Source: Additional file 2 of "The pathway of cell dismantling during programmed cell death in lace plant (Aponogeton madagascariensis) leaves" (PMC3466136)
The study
Lace plant leaves form holes by developmental programmed cell death (PCD) in areoles, the spaces between veins. Death starts at the centre of an areole and spreads outwards, stopping four to five cells from the veins. The authors use live imaging and staining to follow cell changes in window stage (stage 2) leaves.

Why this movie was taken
It is part of the live-imaging description of cells in early PCD (EPCD). The leaf is from a sterile-cultured plant, with no drug treatment or fluorescent stain described for this movie. It is a single light-microscope view (DIC optics, wet mount). Colours are natural: pink to purple is the vacuolar pigment anthocyanin, green is chlorophyll in chloroplasts. The caption identifies mitochondria as small, round, grey objects. Opening labels point to chloroplasts and transvacuolar strands (TVS). Playback is about 100 times real speed; no clock or scale bar is seen in the supplied frames, and the total time and scale are not stated.

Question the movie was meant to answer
What do the transvacuolar strands and organelles look like in these cells, where are they, and how do they behave over time?

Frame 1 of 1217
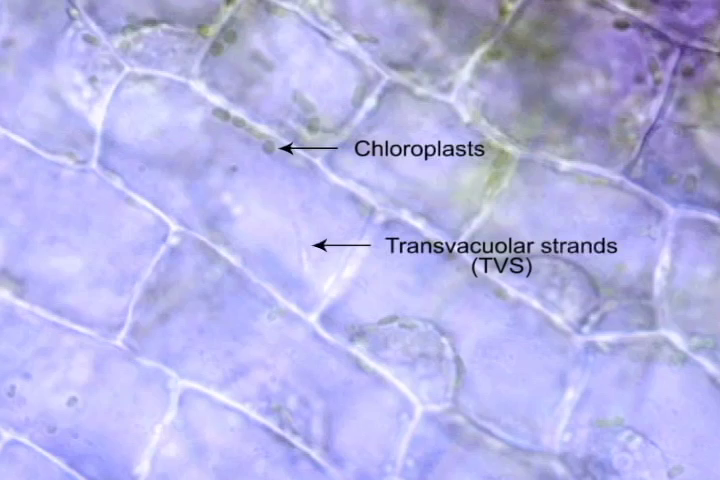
These are living leaf cells in early PCD, each mostly filled by a large central vacuole that presses a thin layer of cytoplasm against the wall. In healthy plant cells, transvacuolar strands are cytoplasmic bridges through this vacuole, sheathed by tonoplast; actin cables run through them toward the nucleus and the cell edge and carry organelles, probably with myosin XI as motor (PMC2504477). The movie asks whether that transport network still works once the death programme has begun, and how strands, chloroplasts and mitochondria behave.

At the start the cells look structurally intact: neighbours still meet at continuous walls, the cytoplasm has not pulled away from them, and a fine strand crosses the labelled cell's vacuole, which implies an unruptured tonoplast. Chloroplasts are sparse and lie mainly along the cell edges, as expected when the vacuole takes up most of the volume. Several cells hold a granular, dome-shaped body against a wall, some edged by chloroplasts; these are probably nuclei with surrounding cytoplasm, though a cytoplasmic pocket is possible. Anthocyanin is strongest in a corner cell. In lace plant windows, marked pink colour belongs to cells that will not die, while early PCD cells generally lack it (PMC3118178), so that cell may lie at the edge of the dying region, although focal depth and overall tint limit the comparison. A single frame cannot show whether the cytoplasm is streaming.

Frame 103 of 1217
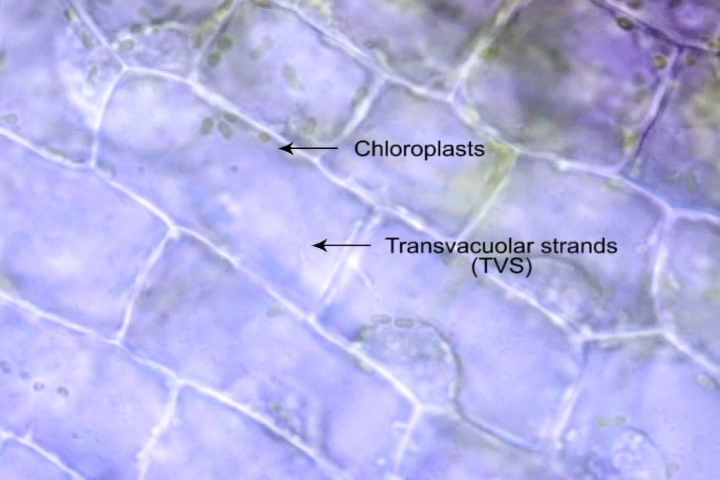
The cytoplasm is still moving its organelles, so transport has not stopped in these early PCD cells. In the labelled cell, chloroplasts that lay in a row along the wall shift relative to one another, and several regroup slightly inward. In the cell nearest the lower corner, a small round body leaves the neighbourhood of the wall, draws alongside a second one and passes it. Both are nearly as large as the chloroplasts, so they are more likely pale chloroplasts than mitochondria. The walls stay put, which rules out simple drift of the leaf. Such separate, unequal movements fit actin–myosin transport better than bulk flow, although the motor is not visible here, and Brownian jostling could add to the smaller shifts.

The strands are changing too. The labelled one is no longer distinguishable, while in the next cell cytoplasm flares out from the cross wall and sends a fine arm toward the large dome. Strands are probably being remodelled, but a thin strand can also slip out of the focal plane. The large dome stays against its wall while chloroplasts shift along its edge, so its surface cytoplasm is probably mobile. No cell shows collapse or retraction from its wall.

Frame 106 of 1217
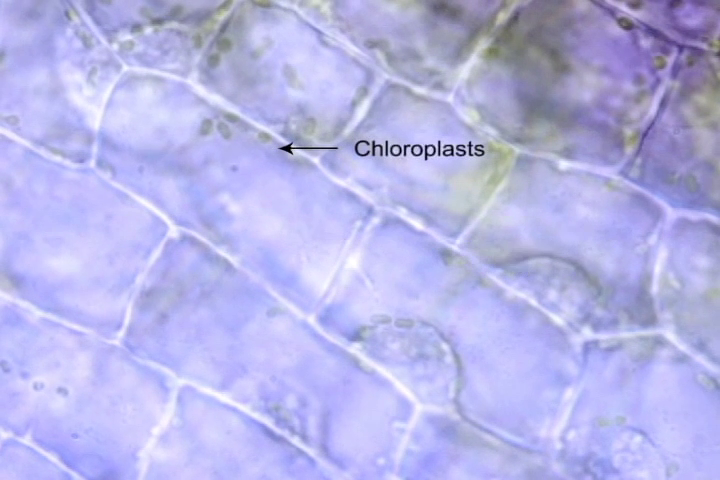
The cells did not visibly change over these three frames. Chloroplasts, the small round bodies and the branched strand beside the cross wall all hold their places. This interval is probably only seconds of real time at about 100 times speed (the frame rate is not given), so it sets no useful limit on streaming and does not show that transport has paused.

With the strand label gone, one granular dome against a long wall can be seen more completely. Its smooth, rounded edge is probably the tonoplast stretched over a nucleus and its surrounding cytoplasm, bulging into the vacuole, although no nuclear envelope or nucleolus can be resolved to confirm this. The intact outline, like that of the larger dome in the neighbouring cell, fits a vacuole that still holds its contents apart from the cytoplasm, as expected before the tonoplast rupture known from later PCD.

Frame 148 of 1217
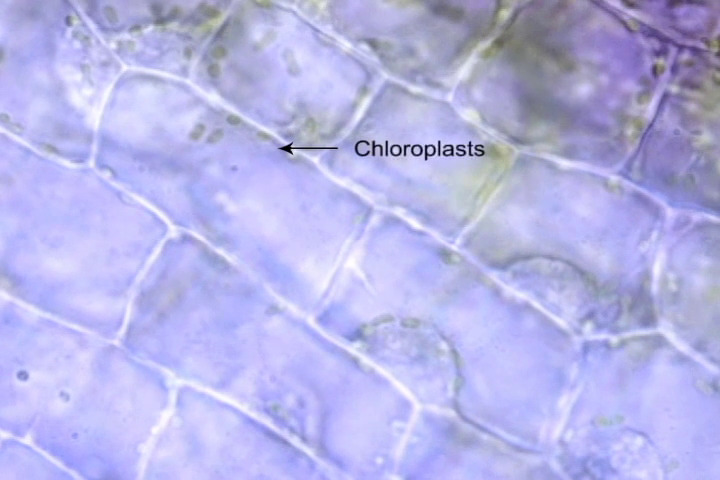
Organelle transport continues in these early PCD cells, but unevenly. In the labelled cell, the small chloroplast group loosens: two chloroplasts move a little further from the wall while one beside the arrow barely shifts. In the cell nearest the lower corner, one of the two chloroplast-sized round bodies draws steadily away from its partner, which hardly moves. Neighbours behaving so differently suggest local engagement with actin–myosin tracks rather than one shared stream, although a body floating near the cytoplasm could also drift.

In that same corner cell, a small peak of cytoplasm on the wall sharpens and sends a fine strand out over the vacuole, so bridges are being built there too, unless the strand merely came into focus. Chloroplasts in the anthocyanin-rich cell also shift slightly along its side wall, so mobility is not limited to the paler cells. The branched strand beside the cross wall persists with a less bright base and a clearer arm, which could be cytoplasm redistributing along it or a small focus change. Both large domes keep their places and bulging outlines, with chloroplasts still lining the more central one, so there is still no visible sign of tonoplast collapse.

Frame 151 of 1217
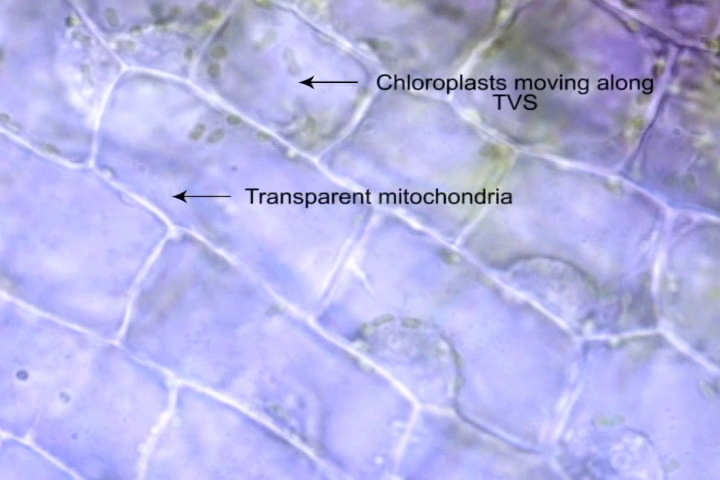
The cells show no clear change over these three frames: chloroplasts, both large domes and the branched strand beside the cross wall hold their places. So short an interval says little about whether streaming is fast, slow or paused.

The authors' new labels identify two kinds of cargo. In the upper cell, they point to a pale, elongated chloroplast group lying away from the walls, apparently over the vacuole, and describe it as moving along a TVS. No strand is resolved there and no travel is visible yet, but a thin cytoplasmic bridge could hold chloroplasts in that position; chloroplasts in cytoplasm above or below the vacuole would look similar.

In the cell below, the label places transparent mitochondria near the long wall, where they barely stand out by DIC and cannot be picked out one by one.

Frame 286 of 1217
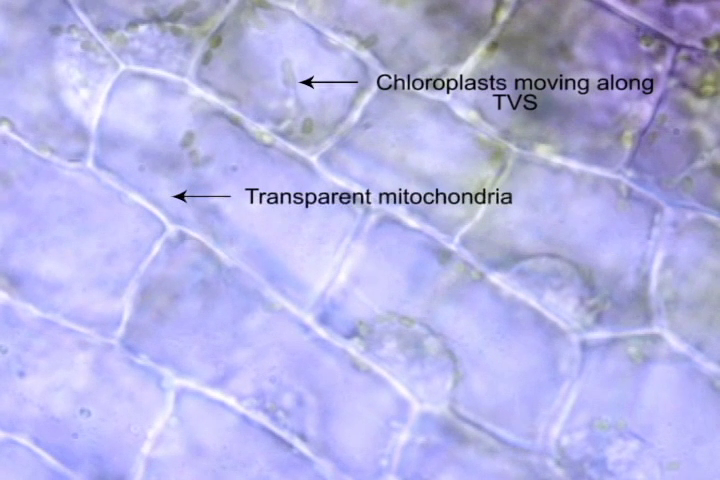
Transport and strand remodelling both continue in these early PCD cells. In the upper labelled cell, the pale chloroplast group shifts slightly toward the lower wall, and a faint line now links it with chloroplasts near that wall. This supports the authors' reading that the chloroplasts ride a transvacuolar strand, but their short, slow shift shows no sustained streaming.

In the cell below, two chloroplasts turn relative to each other and move farther inward, while a third stays pressed against the upper wall. Beside the cross wall, the strand's arm first lengthens until it reaches the central dome, making a bridge between cross wall and probable nucleus; its bright base then drains, leaving a faint line that still touches the dome. Cytoplasm probably flowed along the bridge toward the dome or back to the wall, though part may have left focus. Actin rearrangement could drive this but is not visible. The short strand on the wall of the lower corner cell is also withdrawn.

Chloroplasts rearrange around the domes, which still bulge into the vacuole. The cells therefore retain mobile cytoplasm, without visible collapse. The transparent mitochondria remain too faint to track.

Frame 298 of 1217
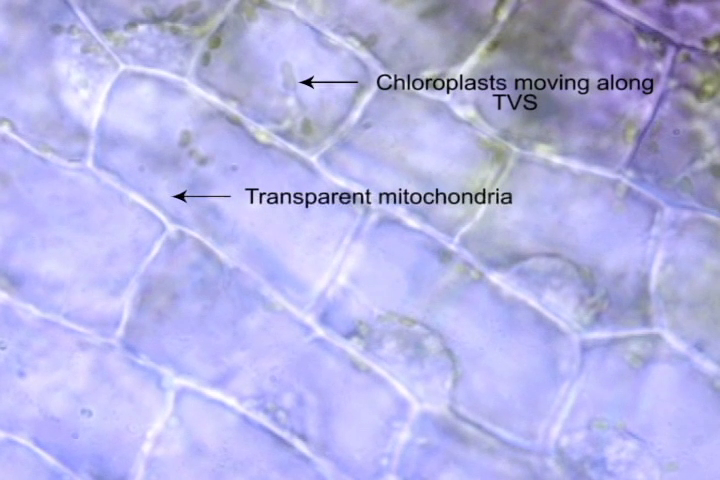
Individual chloroplasts are still being repositioned in these early PCD cells, and neighbours again behave independently. In the cell with the labelled mitochondria, the lower of the two inward chloroplasts swings obliquely early in the interval, so that its two dense ends stand apart like beads, and then holds its place below its partner. A dimmer body lies against its end, probably another chloroplast at a different depth. The beaded look comes with turning, and nothing here shows division. The two could mark an underlying cytoplasmic track, but none is resolved.

In the anthocyanin-rich cell, a chloroplast creeps steadily along the side wall away from the cell corner, while those on the adjoining wall barely move. This fits slow actin-based transport in the cortical cytoplasm, although a small drift is possible over so short a path.

The chloroplasts labelled as riding a TVS hardly advance, and the faint line beneath them persists, so the bridge seems stable over this interval. The domes keep their outlines, with no sign of tonoplast failure.

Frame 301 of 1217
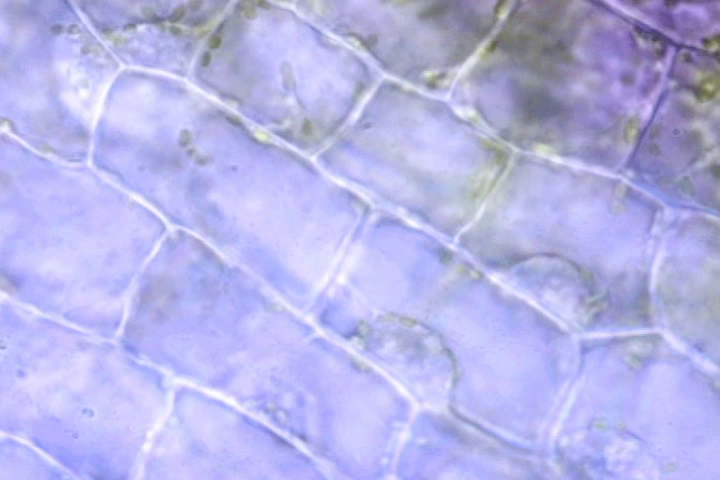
The cells did not visibly change over these three frames. The elongated chloroplast group keeps its place, and the faint line still runs from it toward the chloroplasts by the lower wall, so the probable transvacuolar strand is holding steady. The two inward chloroplasts in the cell below and both domes also stay put. So brief an interval cannot show whether transport has slowed.

With the labels gone, more of the neighbouring cells can be read. Their walls meet in unbroken junctions, and chloroplasts gather at a cell corner and along a cross wall while the cell interiors stay largely clear. That is the layout expected when an intact central vacuole confines most organelles to the peripheral cytoplasm. No strand is resolved across these clear regions, although fine ones could lie outside the focal plane, and the transparent mitochondria still cannot be followed individually.

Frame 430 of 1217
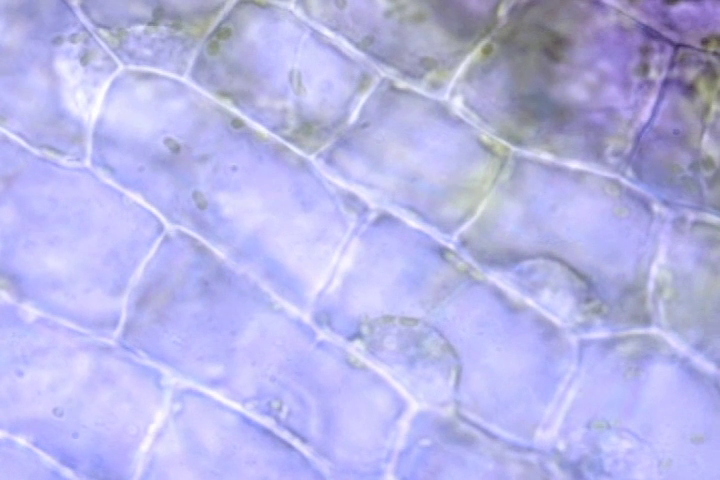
Transport and strand remodelling are both more evident now, so these early PCD cells still run an active cytoplasmic network. In the upper cell, a fine strand can now be followed from the upper wall, past the elongated chloroplasts, toward the group at the lower wall. This strengthens the authors' reading of a TVS carrying chloroplasts, though these cargoes move only slightly.

In the cell below, the two inward chloroplasts part: one advances more than its own length toward the lower wall, while the other turns and shifts slightly toward the near end wall. A dimmer body between them is left behind. Such different movements argue against bulk drift and suit separate actin–myosin tracks, though none is resolved.

A fine strand also appears between the central dome and the opposite wall while the one to the cross wall fades, so the cytoplasm around the probable nucleus changes its anchorage.

In the anthocyanin-rich cell, the side-wall chloroplast keeps moving away from the corner, slowing before it is lost from view, and fine branched strands emerge nearby. Across that wall, chloroplasts travel inward and a strand takes on a new orientation, though focus may contribute. The domes remain smoothly bulging, with no visible tonoplast collapse.

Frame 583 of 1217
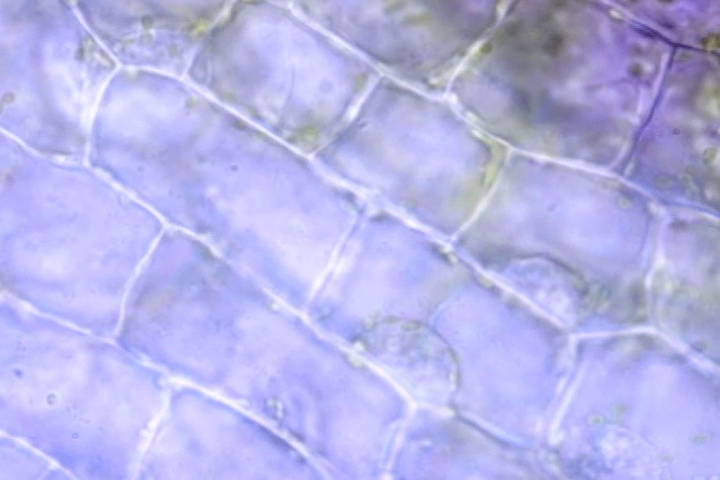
The transvacuolar strand in the upper cell now acts as a working transport route. Its elongated chloroplasts, which had barely advanced before, slide down it and join the cluster at the lower wall by mid-interval, leaving a thin bare strand that persists. Travel along the strand fits myosin-driven movement on actin, and the bridge evidently outlasts its cargo.

In the cell below, the two inward chloroplasts part. One creeps to the lower wall, where it is no longer distinct; the other turns, lingers, then heads for the upper wall and leaves the vacuole region late. Opposite routes at unequal speeds again argue against drift.

In the anthocyanin-rich cell, the fine branched strand changes course and links more clearly to the side wall, while across that wall chloroplasts gather near the corner. A fine strand still joins the central dome to the opposite wall, as expected if the dome holds the nucleus. The domes keep their smooth bulge, so the tonoplast probably remains intact.

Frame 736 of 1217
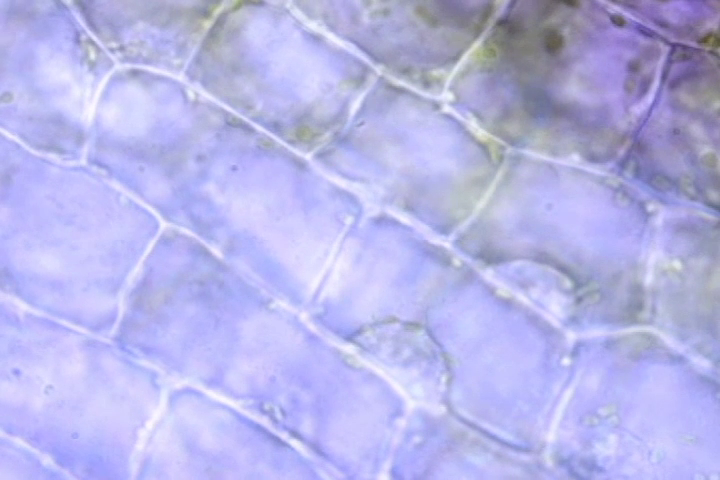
The strands now turn over while organelle transport continues, so these early PCD cells are still reorganising their cytoplasm. In the upper cell, the bare strand left after its chloroplasts slid away fades within the first part of the interval, while the chloroplasts stay clustered at the lower wall. The bridge therefore outlasted its cargo only briefly. It probably thinned and was withdrawn into the peripheral cytoplasm, though it may have left focus. In the anthocyanin-rich cell, the branched strand also fades early, and late in the interval chloroplasts line up beside the side wall.

The domes change more than before. In the cell next to the upper strand-bearing cell, a large granular dome loses its chloroplast-lined rim and becomes dim. The end-wall dome sinks slightly and looks flatter-topped, and the central one becomes angular where its strand attaches, as if the strand pulled out the tonoplast there. Cytoplasm and the presumed nuclei may be moving away from this plane or being pressed toward the walls by the vacuole; a slow focus change would look similar. The edges of the central and end-wall domes remain continuous, without visible tonoplast collapse.

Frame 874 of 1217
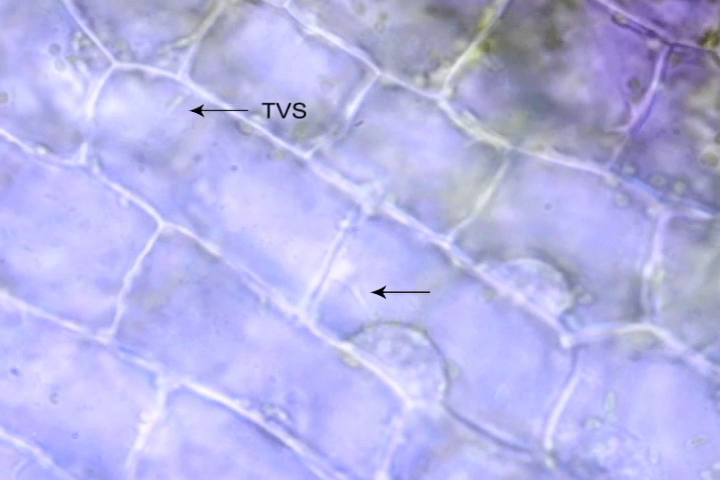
A new transvacuolar strand grows in as old ones disappear, so these early PCD cells still build or rearrange cytoplasmic bridges. In the elongated cell below the upper strand-bearing cell, a bright strand extends from the upper wall out over the vacuole, and by the end an elongated chloroplast lies on it. It starts where one of this cell's inward chloroplasts had returned to the wall, so the same chloroplast is probably setting out again. The other label marks a shorter, fainter strand beside the cross wall, clearest at the end. Actin bundles probably support both, although strands entering focus would look much the same.

The central dome's link to the opposite wall is no longer distinguishable, and its angular shoulder rounds off, as expected if the strand had been pulling on it. Neither this dome nor the end-wall one regains height. The fading dome in the cell next to the upper strand-bearing cell sinks further, until clear vacuole shows above its wall and granular cytoplasm remains mainly at the two corners. Vacuole swelling, movement of the presumed nuclei or a focus shift could explain this. The two remaining dome edges stay continuous, without visible tonoplast collapse.

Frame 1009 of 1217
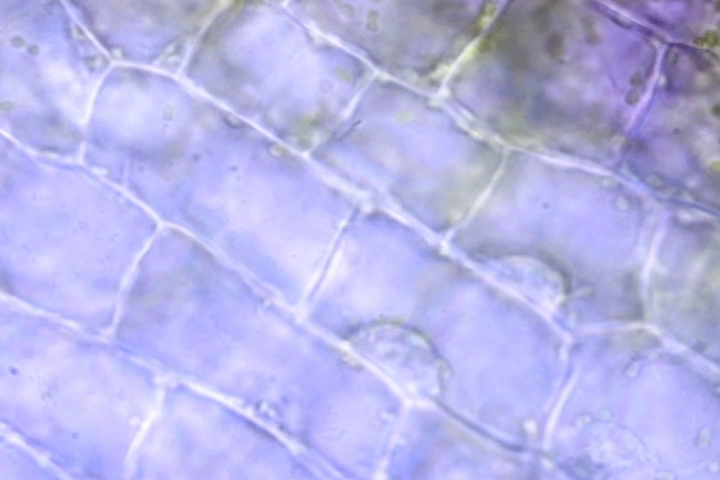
A chloroplast now travels along the labelled transvacuolar strand, so transport on newly visible bridges persists in these early PCD cells. It slides inward from the upper wall by nearly its own length in the first two-thirds of the interval, with the strand still linking it to the wall behind, then holds its place as the link fades. A tiny grey body keeps just ahead of it and could be a mitochondrion on the same track. The directed path fits actin–myosin transport.

The strand labelled beside the cross wall fades soon after the interval begins. A small cytoplasmic projection on the nearby long wall sharpens briefly, then flattens, while fine strands project from a wall of the shaded upper cell and then fade. In the anthocyanin-rich cell, an elongated chloroplast comes into view beside a fine line leading to two others.

In the cell next to the upper strand-bearing cell, the granular dome is now gone, leaving small clumps of cytoplasm at the corners; its contents, probably including the nucleus, have left this plane or been flattened. The granular dome near the lower corner regains a clear edge. The two established domes keep continuous edges, without visible tonoplast collapse.

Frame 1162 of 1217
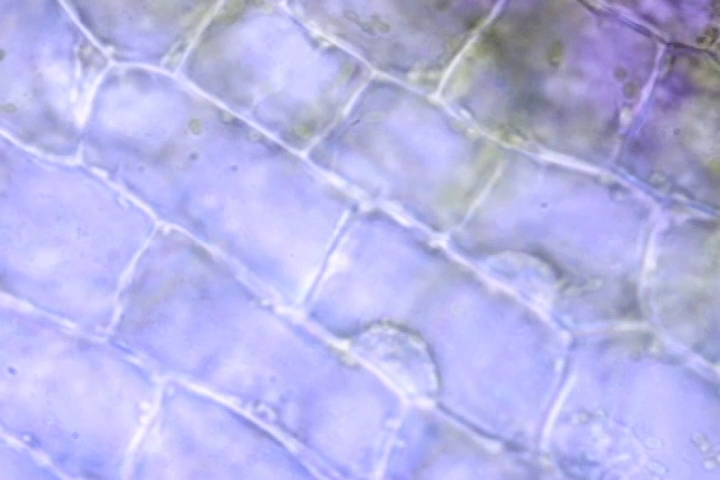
These early PCD cells keep building and withdrawing cytoplasmic bridges and moving organelles. In the cell with the end-wall dome, a fine strand emerges from the long wall opposite early on, persists through mid-interval, then fades. Actin reorganisation could produce such a short-lived bridge, though passage through focus could look similar. Beside the dome, small organelles extend in a short chain into the vacuole region, perhaps along another strand, while strand-like cytoplasm becomes clearer at an upper cell corner.

The chloroplast that had slid inward on the labelled strand first stalls, then advances by more than its own length in the middle of the interval, looks sharper and stops again. Stop-and-go travel fits intermittent actin–myosin transport better than drift. In the anthocyanin-rich cell, an elongated chloroplast or overlapping pair approaches two chloroplasts by the side wall, then is no longer distinct, and the two separate.

The edge of the granular dome near the lower corner fades in mid-interval and is visible again by the end, probably through focus, while chloroplasts move around it. The central dome continues to sink slowly. Both established domes keep continuous edges, without visible tonoplast collapse.

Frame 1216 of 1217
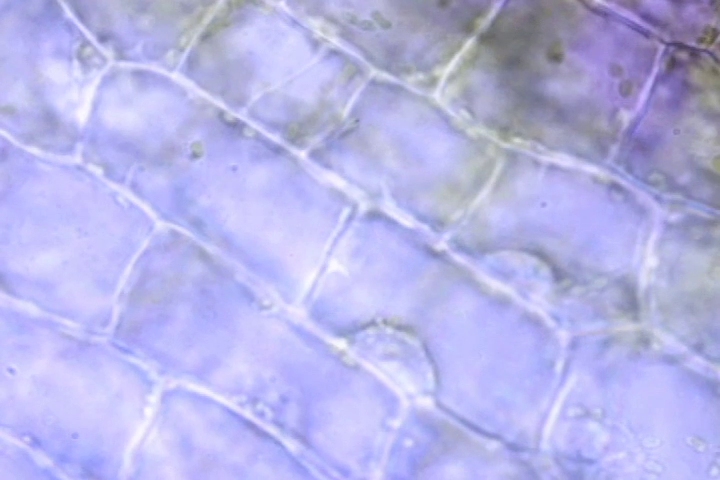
These early PCD cells are still forming cytoplasmic bridges as the movie ends. In the upper cell, a fine strand sharpens gradually until it spans the vacuole from wall to wall; cytoplasm probably extended along actin bundles. Beside the cross wall, a short projection becomes distinctly pointed late on, like the base of another strand. Several cell edges sharpen too, so a focus shift may contribute.

The inward-creeping chloroplast pauses, advances again by about its own length mid-interval, then stops. This repeated stop-and-go movement further supports intermittent actin–myosin transport, though no track is resolved here. Near the lower corner, chloroplasts spread apart around the granular dome, which is still present and probably holds a nucleus, though this is unconfirmed.

The central and end-wall domes keep continuous edges but end the movie lower than they began, by about a quarter and a seventh, and the walls remain lined with cytoplasm. Through the end of this movie, these cells keep remodelling strands and moving organelles without visible tonoplast collapse; later dismantling lies outside what it shows.

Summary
In these early PCD cells, a large vacuole confines most organelles to the thin cytoplasm along the walls, while transvacuolar strands bridge its interior. In other plant cells, actin and myosin drive such transport (PMC2504477); neither is visible here. Real times cannot be given because the frame rate is unknown.

By frame 103, chloroplasts were moving independently of one another. An elongated chloroplast group, labelled on a TVS at frame 151, barely advanced until after frame 430, then slid about two chloroplast lengths to the lower wall before frame 583. Its bare strand faded between frames 583 and 736. In the cell below, a chloroplast returned to the upper wall by frame 583; a strand grew out there before frame 874, and probably the same chloroplast slid along it, then moved in a stop-and-go manner to the end. Other strands appeared between frames 1009 and 1162, and one spanned an upper cell by frame 1216.

The granular domes, probably nuclei with surrounding cytoplasm, slowly sank. The central one lost about a quarter of its height and the end-wall one about a seventh, and a third, in an upper cell, disappeared between frames 583 and 1009. A slow focus change may contribute. No cell showed visible tonoplast collapse or retraction from its wall, so the transport system probably remained functional throughout.

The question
Partly answered. The strands are fine, sometimes branched bridges across the vacuole, or short projections from walls, and they form, shift and fade (frames 103, 286, 430, 736, 874, 1216). Some link the central dome to a wall (frames 286, 430). Some apparent changes may be focus shifts. Chloroplasts lie mainly along walls, at corners and around domes, with a few over the vacuole; they move separately and intermittently. Frames 430–583 and 874–1009 give the best evidence of travel along strands.

Mitochondria are answered poorly. Those labelled at frame 151 are too faint to follow. Tiny round grey bodies beside moving chloroplasts (about frames 478–544 and 952–1012) fit the caption's description, but are not confirmed. In other work on lace plant, mitochondria in early PCD cells cluster but still stream, and strands are more frequent than in cells that survive (PMC3118178). The anthocyanin-rich corner cell may be such a survivor and also moves chloroplasts and forms strands, but one cell is too little for a comparison, and no later-stage cells are included.

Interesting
1. Strand-like cytoplasm recurs beside the same cross wall (frames 103–286, 874, 1216), at first reaching from it to the central dome. This could be a persistent anchoring site for actin; early PCD cells of lace plant have unusually thick actin bundles (PMC3590192). Confidence is low to moderate, because a lasting strand could move in and out of focus. Three-dimensional time-lapse with an actin marker would distinguish these.

2. One strand outlasted its chloroplast cargo, then faded (frames 430–736). Strands may not need large cargo to persist, but could become less stable without it. Moderate confidence in the sequence, low in any causal link. Strand lifetimes with and without cargo could be compared, and actin or myosin inhibitors tested.

3. Domes in several cells sank together without rebounding. In the authors' companion movie of later PCD, a swelling vacuole flattens a labelled nucleus of the same domed appearance before the tonoplast ruptures, so this could be an early, slow form of the same pressure. Confidence is low, because nuclear migration or a drifting focal plane would look similar. DNA and tonoplast markers followed in three dimensions, with vacuole volume measured, would test this.

